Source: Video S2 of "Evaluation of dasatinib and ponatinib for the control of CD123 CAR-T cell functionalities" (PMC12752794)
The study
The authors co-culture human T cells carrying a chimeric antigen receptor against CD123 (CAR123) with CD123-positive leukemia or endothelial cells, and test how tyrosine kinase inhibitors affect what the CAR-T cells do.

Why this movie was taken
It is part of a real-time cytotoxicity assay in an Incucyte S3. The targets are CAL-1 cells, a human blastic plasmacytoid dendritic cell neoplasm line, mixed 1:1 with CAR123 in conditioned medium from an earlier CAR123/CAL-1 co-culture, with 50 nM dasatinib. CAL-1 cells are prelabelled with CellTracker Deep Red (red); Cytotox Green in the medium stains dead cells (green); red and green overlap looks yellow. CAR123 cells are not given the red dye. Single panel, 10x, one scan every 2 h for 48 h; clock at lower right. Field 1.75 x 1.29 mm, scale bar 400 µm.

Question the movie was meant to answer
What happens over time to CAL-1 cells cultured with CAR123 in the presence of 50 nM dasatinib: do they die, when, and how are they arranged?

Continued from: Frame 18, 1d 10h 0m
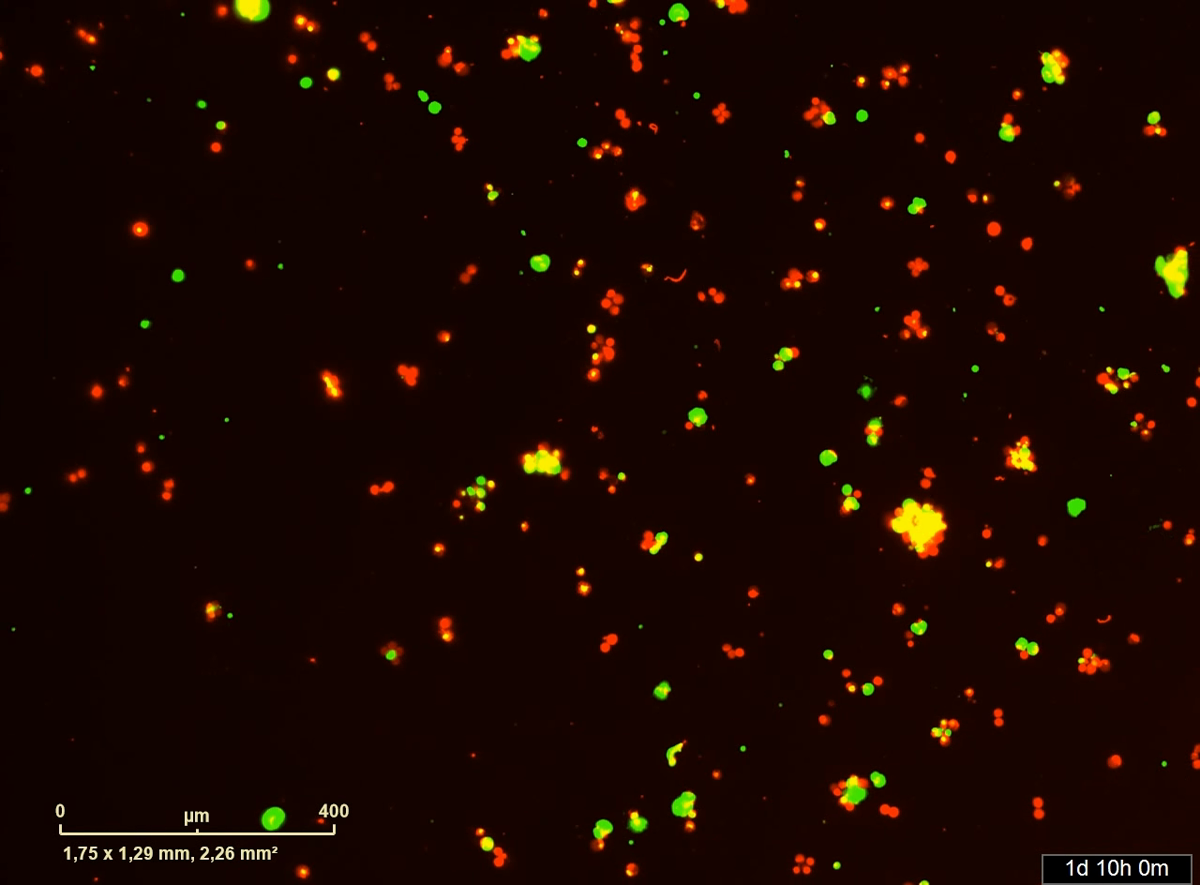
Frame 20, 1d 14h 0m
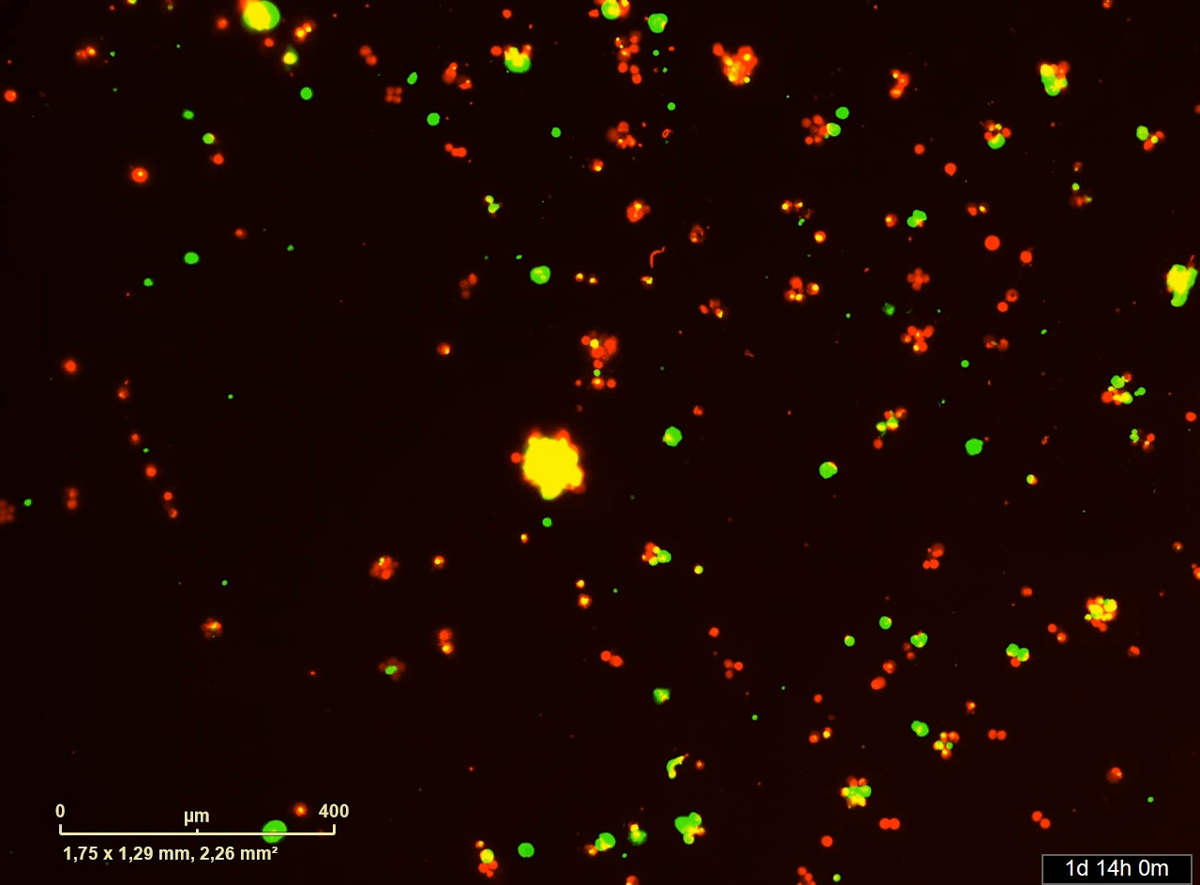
The CAL-1 population becomes more unevenly sorted: two mixed clusters apparently fuse into one large aggregate, while intact dispersed cells keep thinning out. Between 34 and 36 h the largest cluster leaves its site, and a smaller one about 550 µm away becomes an aggregate over 100 µm across as nearby small groups vanish. Division or killing could not add that much labelled mass in two hours, so arrival and recruitment are likelier. By 38 h it rounds up, suggesting adhesive compaction, with dye-excluding cells at its rim; the saturated core hides the true death count.

Another mixed cluster apparently absorbs an intact group, while a dead body briefly beside it moves elsewhere. Local currents probably carry loosely attached clusters; pulling by T cells remains possible, but the long jump makes it less convincing as the sole cause.

One stationary trio gains a Cytotox-positive cell while an intact foursome persists. Outside the large aggregates about three in five labelled cells still exclude Cytotox Green at 38 h, but their number is now about 40% below the start. Recruitment takes some and membrane failure others, so local death is steady rather than sudden.

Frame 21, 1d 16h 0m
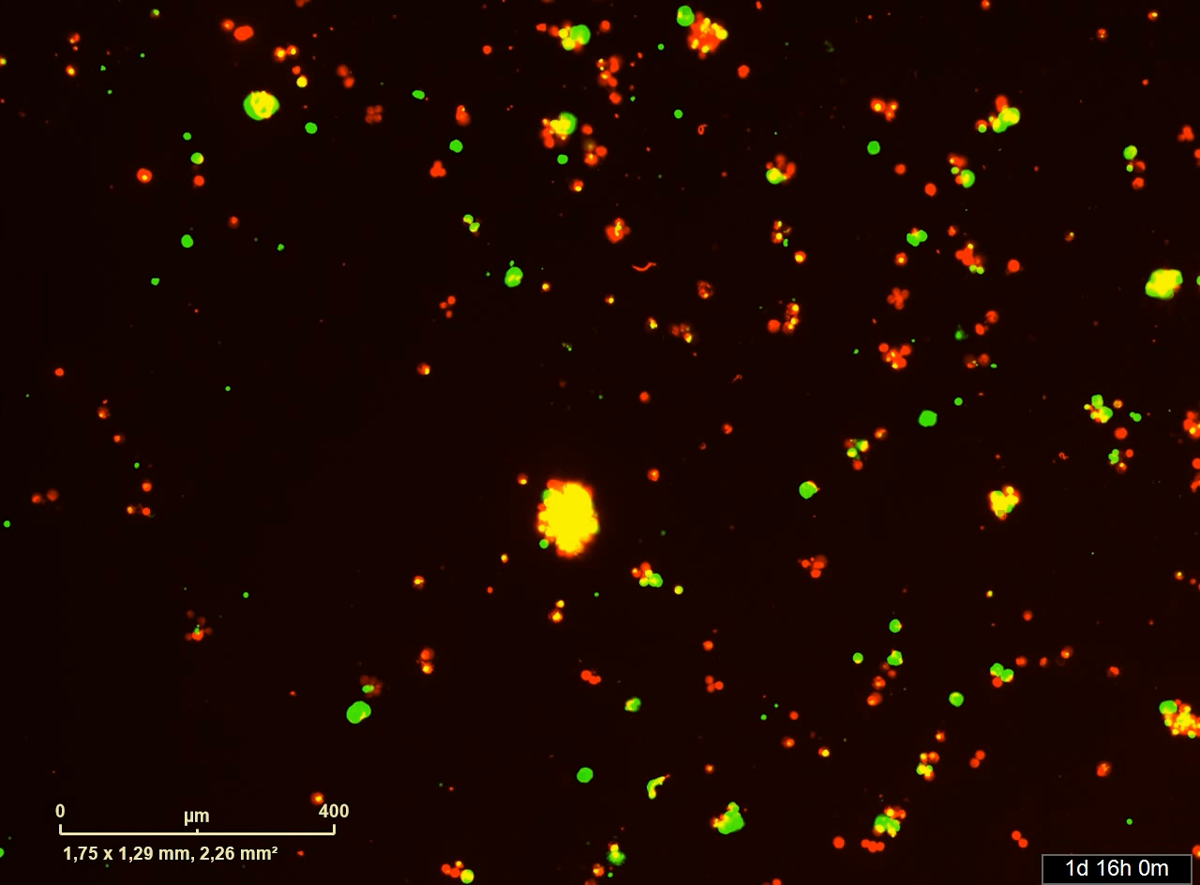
The largest aggregate keeps moving and reshaping, with at most modest growth, rather than showing obvious killing in place. Between 38 and 40 h it moves about 70 µm relative to the stationary neighbours, and a nearby group of about ten labelled cells, most of them still excluding Cytotox Green, disappears. The aggregate's projected area rises by only about 7%, so it may have taken the group in and stacked it, or the group may have been carried away. The aggregate loses its rounded outline and is roughly 120 µm long, with dye-retaining cells along one flank and a Cytotox-positive body now at its edge. That lumpy shape fits newly attached cells that have not yet been compacted. Cells that join may still be alive, since the saturated core cannot show whether they die there.

Several mixed clusters and a large dead body are also displaced, the dead body by about 250 µm, while many intact groups between them keep their arrangement. Patchy flow acting on loosely attached bodies would explain this; unseen T cells could add adhesion or pulling.

Intact foursomes persist, and the number of dye-excluding cells outside the large aggregates hardly changes in this interval, so there is still no killing wave at 40 h.

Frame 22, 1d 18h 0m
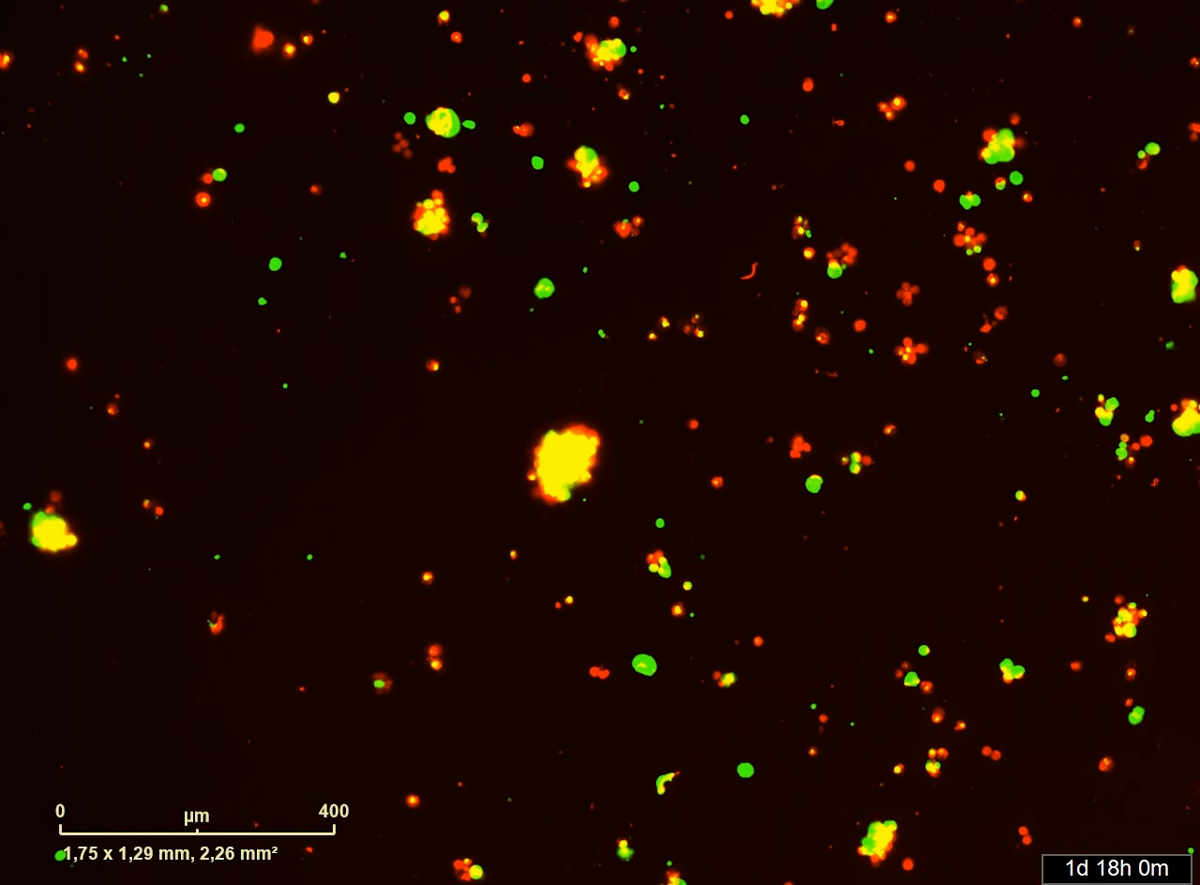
CAL-1 cells keep being sorted into mixed clusters, and this now happens at several sites rather than around one dominant aggregate. By 42 h, mixed clusters about 60-70 µm across appear where neither cluster nor enough nearby cells existed at 40 h. They therefore probably arrived already assembled, rather than forming through two hours of killing. The largest aggregate moves nearly 80 µm relative to stationary neighbours without growing clearly, although its path may have taken in a single cell. Smaller clusters probably absorb adjacent labelled cells.

One group of dye-excluding cells joined to a dead body seems to travel about 150 µm with its arrangement largely kept, implying cohesive contacts. An intact foursome also probably moves about 175 µm past a dead body that barely shifts. Patchy flow acting on differently attached bodies, or pulling by unseen T cells, could explain this.

Some foursomes stay intact, but survivors are no longer a clear majority: about half of the labelled cells that can be counted outside the large aggregates are now Cytotox-positive, and the dye-excluding ones there drop by about a fifth in two hours. Gathering and movement through the field account for part of that drop, so it is not proof of a killing burst. CAR signalling may be restrained, but it is not shown to protect most targets, and deaths within cluster cores remain uncountable.

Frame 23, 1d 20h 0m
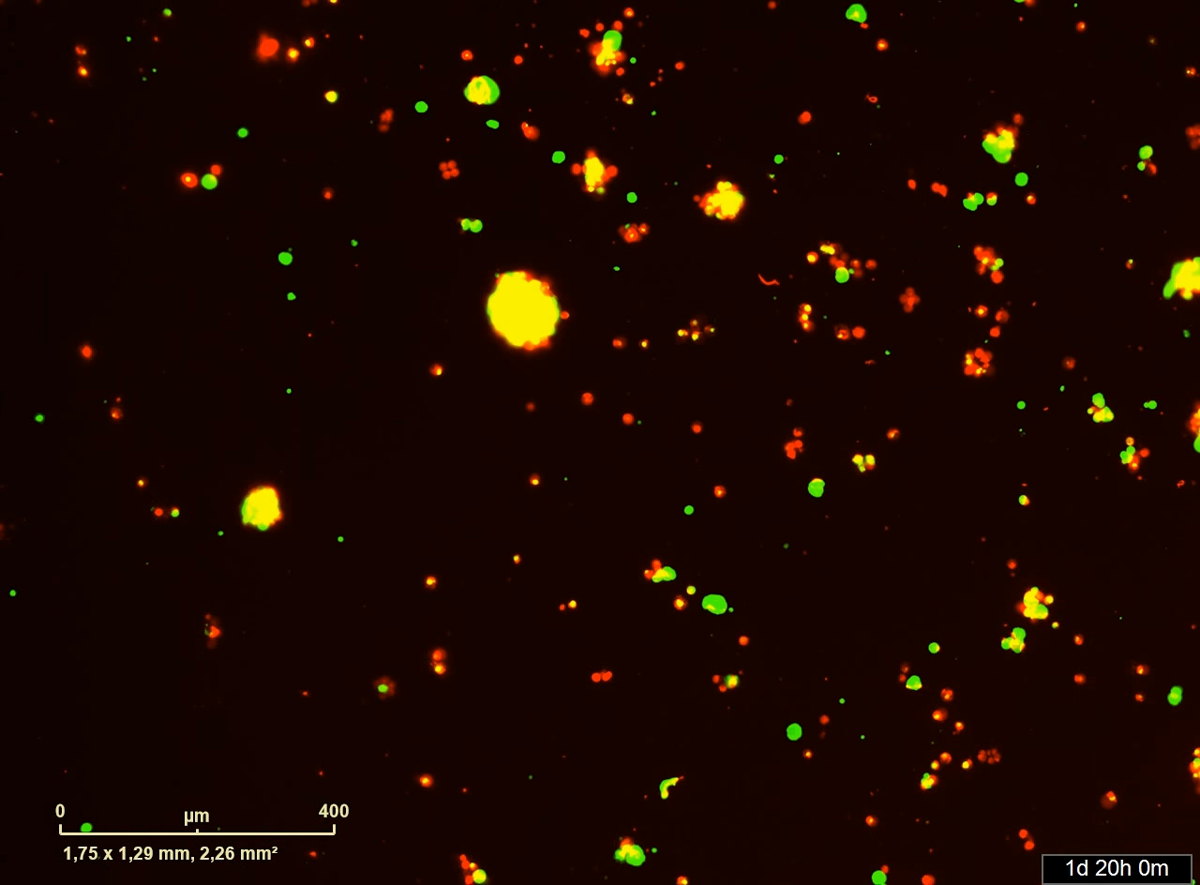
The largest CAL-1 aggregate is still moving and compacting between 42 and 44 h. It travels about 230 µm past neighbours that mostly stay put, and its lumpy outline becomes nearly round at a similar overall width. A large dead body and a dye-excluding trio near its path vanish and were probably absorbed. Several single labelled cells now lie around the vacated site; some may have been shed from its rim, making this probable exchange rather than pure gathering.

A mixed cluster from the far side of the field shifts about 300 µm, and lone dead bodies move roughly 70-135 µm the same general way. Dead bodies cannot crawl, so local flow is the likelier carrier, with adhesion holding clusters together; T-cell pulling remains unproven. Another cluster vanishes while a similar one appears about 400 µm away, so identity is uncertain.

A dye-excluding foursome loosens into four distinct round cells in place. Outside the large aggregates roughly half of the labelled cells still exclude Cytotox Green, and that share barely moves in this interval, so loss is gradual here rather than a wave.

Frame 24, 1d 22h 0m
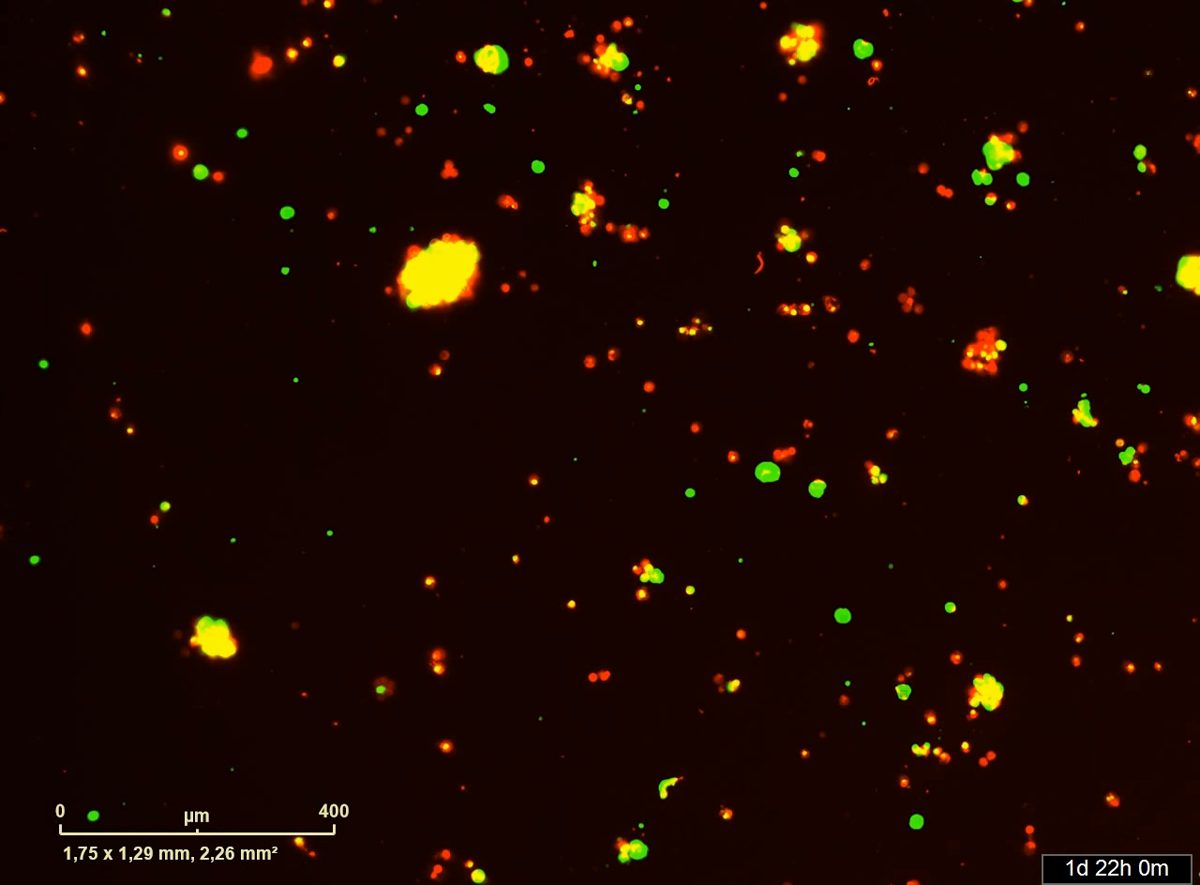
The CAL-1 population keeps consolidating at 46 h, and one gathering involves mostly living cells. Several small groups and pairs next to a stationary rosette disappear as it grows to about 60-70 µm. Most of its members still exclude Cytotox Green, with a few positive bodies among them. Clustering therefore need not begin with mass death; adhesion, perhaps through unseen T cells, could hold live targets together.

The largest aggregate moves about 130 µm past stationary singles and elongates again. A nearby dead pair vanishes, probably absorbed, so the rounding at 44 h was temporary. Two other mixed clusters apparently fuse into one compact cluster roughly 85-150 µm away.

One mixed cluster shifts about 200 µm opposite to nearby dead bodies, while others barely move. Local, swirling flow or pulling by T cells could explain this better than uniform drift. Some dispersed cells and small groups remain intact, but close to half of the labelled cells outside the large aggregates are Cytotox-positive, several as singles whose dye uptake is confined to a small centre. These are probably shrunken late-apoptotic cells that died on their own site rather than in clusters, so death is spread through the field even without a late wave.

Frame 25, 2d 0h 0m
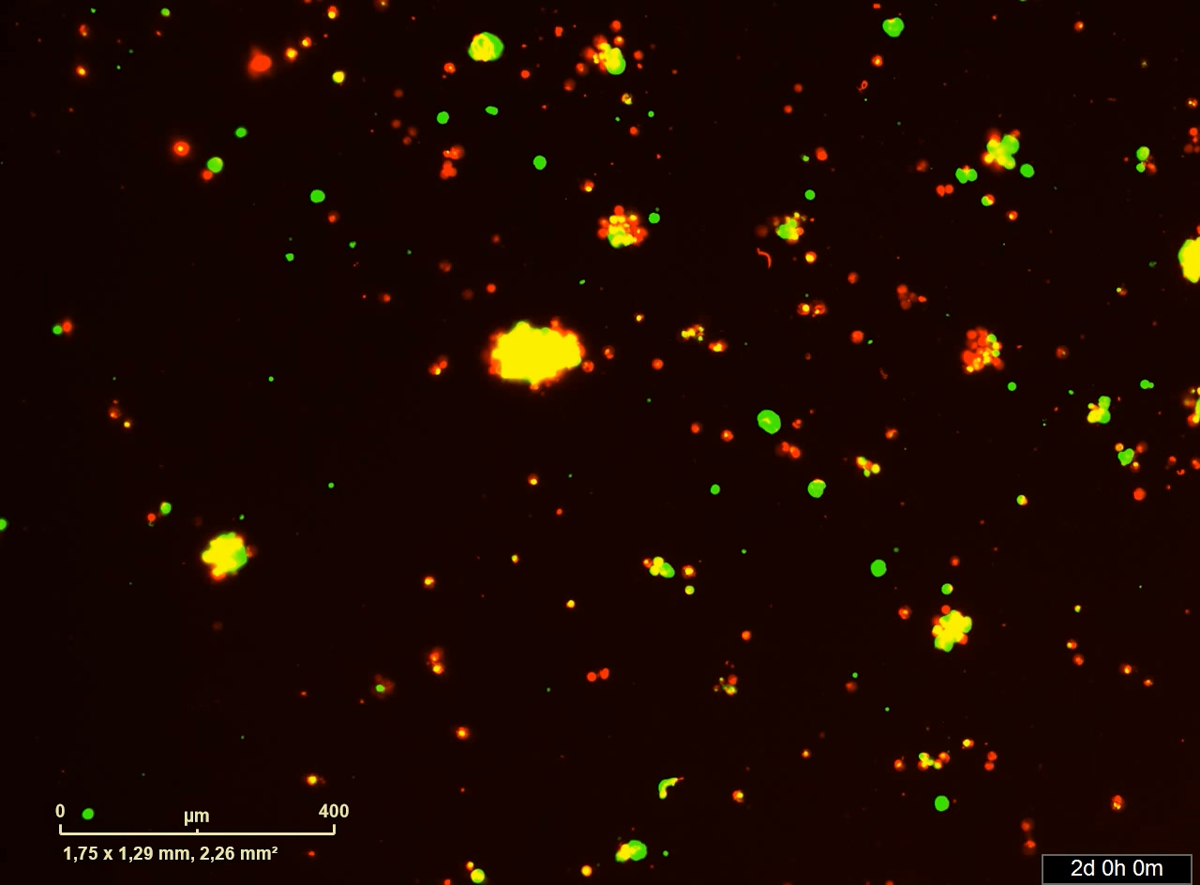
CAL-1 cells end the 48 h still gathering into mixed clusters, without a late killing wave outside them. A mixed cluster and the adjacent labelled chain become one rosette about 65-70 µm across, with many dye-excluding cells around Cytotox-positive ones, so merging fits better than sudden death. A mostly dye-excluding rosette elsewhere persists in place. The largest aggregate moves about 185 µm and lengthens to roughly 150 µm, ending against two labelled cells that stayed put: gathering can mean a cluster reaching stationary cells.

A large dead body shifts about 75 µm past a nearly stationary pair, favouring patchy flow plus adhesion; T-cell pulling remains possible. One mixed cluster disappears near the field edge and probably leaves, so local counts are not total death.

Death is by now substantial. Outside the large aggregates about half of the labelled cells are Cytotox-positive, many of them dispersed singles, and the intact cells number roughly 60% fewer than at the start; cluster cores hide a further uncounted share. Partial CAR inhibition by 50 nM dasatinib fits loss that is slow and scattered yet ends large, although spontaneous or drug-related death could contribute.

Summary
CAR123 T cells recognise CD123 on CAL-1 cells and normally kill them after Lck-dependent signalling; dasatinib should inhibit that step. About nine in ten CAL-1 cells start intact, round and dispersed. Through 10-12 h singles become pairs or foursomes in place, probably by division, and intact cells outnumber those at the start by 15-20%. Scattered cells meanwhile lose membrane integrity and some early dead bodies swell. After that, losses outpace gains: the Cytotox-positive share of labelled cells climbs steadily, from about 8% at 0 h to 19% at 14 h, 39% at 34 h and roughly half by 42-48 h. From about 16-28 h, mobile mixed clusters appear and merge; by 48 h the largest is about 150 µm long, mainly through recruitment and fusion.

By 48 h, dye-excluding cells outside the large aggregates are about 60% fewer than at the start, and many remaining singles have Cytotox-positive centres. Some cells joined clusters or left, but cumulative death is substantial even without a sudden wave. Incomplete CAR inhibition fits this, as does spontaneous or drug-related death. T cells are unlabelled, so their role is inferred.

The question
CAL-1 cells do die, but gradually: about a fifth of labelled cells are positive by 14 h, two fifths by 34 h and about half by 42-48 h, both singly and in clusters. Living cells persist at 48 h as dispersed cells and at cluster rims. Their arrangement changes from singles and pairs (0 h) to small groups (14 h), then to mixed clusters beside scattered cells (34-48 h). A companion CAL-1 co-culture from the same study, apparently without dasatinib, dies faster: about two fifths positive by 14 h, over half by 20 h and two thirds by 48 h. So 50 nM dasatinib probably delays killing and leaves some targets alive, but does not prevent it. This rests on one field of each and on file order plus the faster death for which video is which. The proportions are approximate because cluster cores saturate, clusters move in and out, and Cytotox-only bodies have uncertain identity. Without a culture lacking CAR123, deaths cannot be assigned wholly to CAR killing.

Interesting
1. Mixed clusters keep dye-excluding cells around Cytotox-positive cores (34-48 h). In the faster-dying companion culture, several large clusters are present by 20 h, whereas here the first to exceed about 60 µm clearly comes at 28 h, so clustering goes with killing. Activated T cells, dead cells or released DNA might act as glue. I am confident of the mixing, but not of the cause or of whether the core is wholly dead. Label T cells, add DNase or block adhesion molecules such as LFA-1, then use confocal imaging.

2. Clusters travel and fuse while some neighbours stay put. Patchy flow plus adhesion is likelier than T-cell pulling, since dead bodies change place more often than intact cells from the first hours; confidence is moderate. Image every few minutes with inert beads and labelled T cells, with and without plate movement.

3. Some Cytotox-positive bodies grow several times wider than a cell, early around labelled cores, one to about 50 µm, and later as CellTracker-poor discs up to about 35 µm across. They could be swollen nuclei, spilled chromatin or dead T cells; confidence in their identity is low. Label T cells, stain histones and compare caspase inhibition with perforin-deficient CAR-T cells.

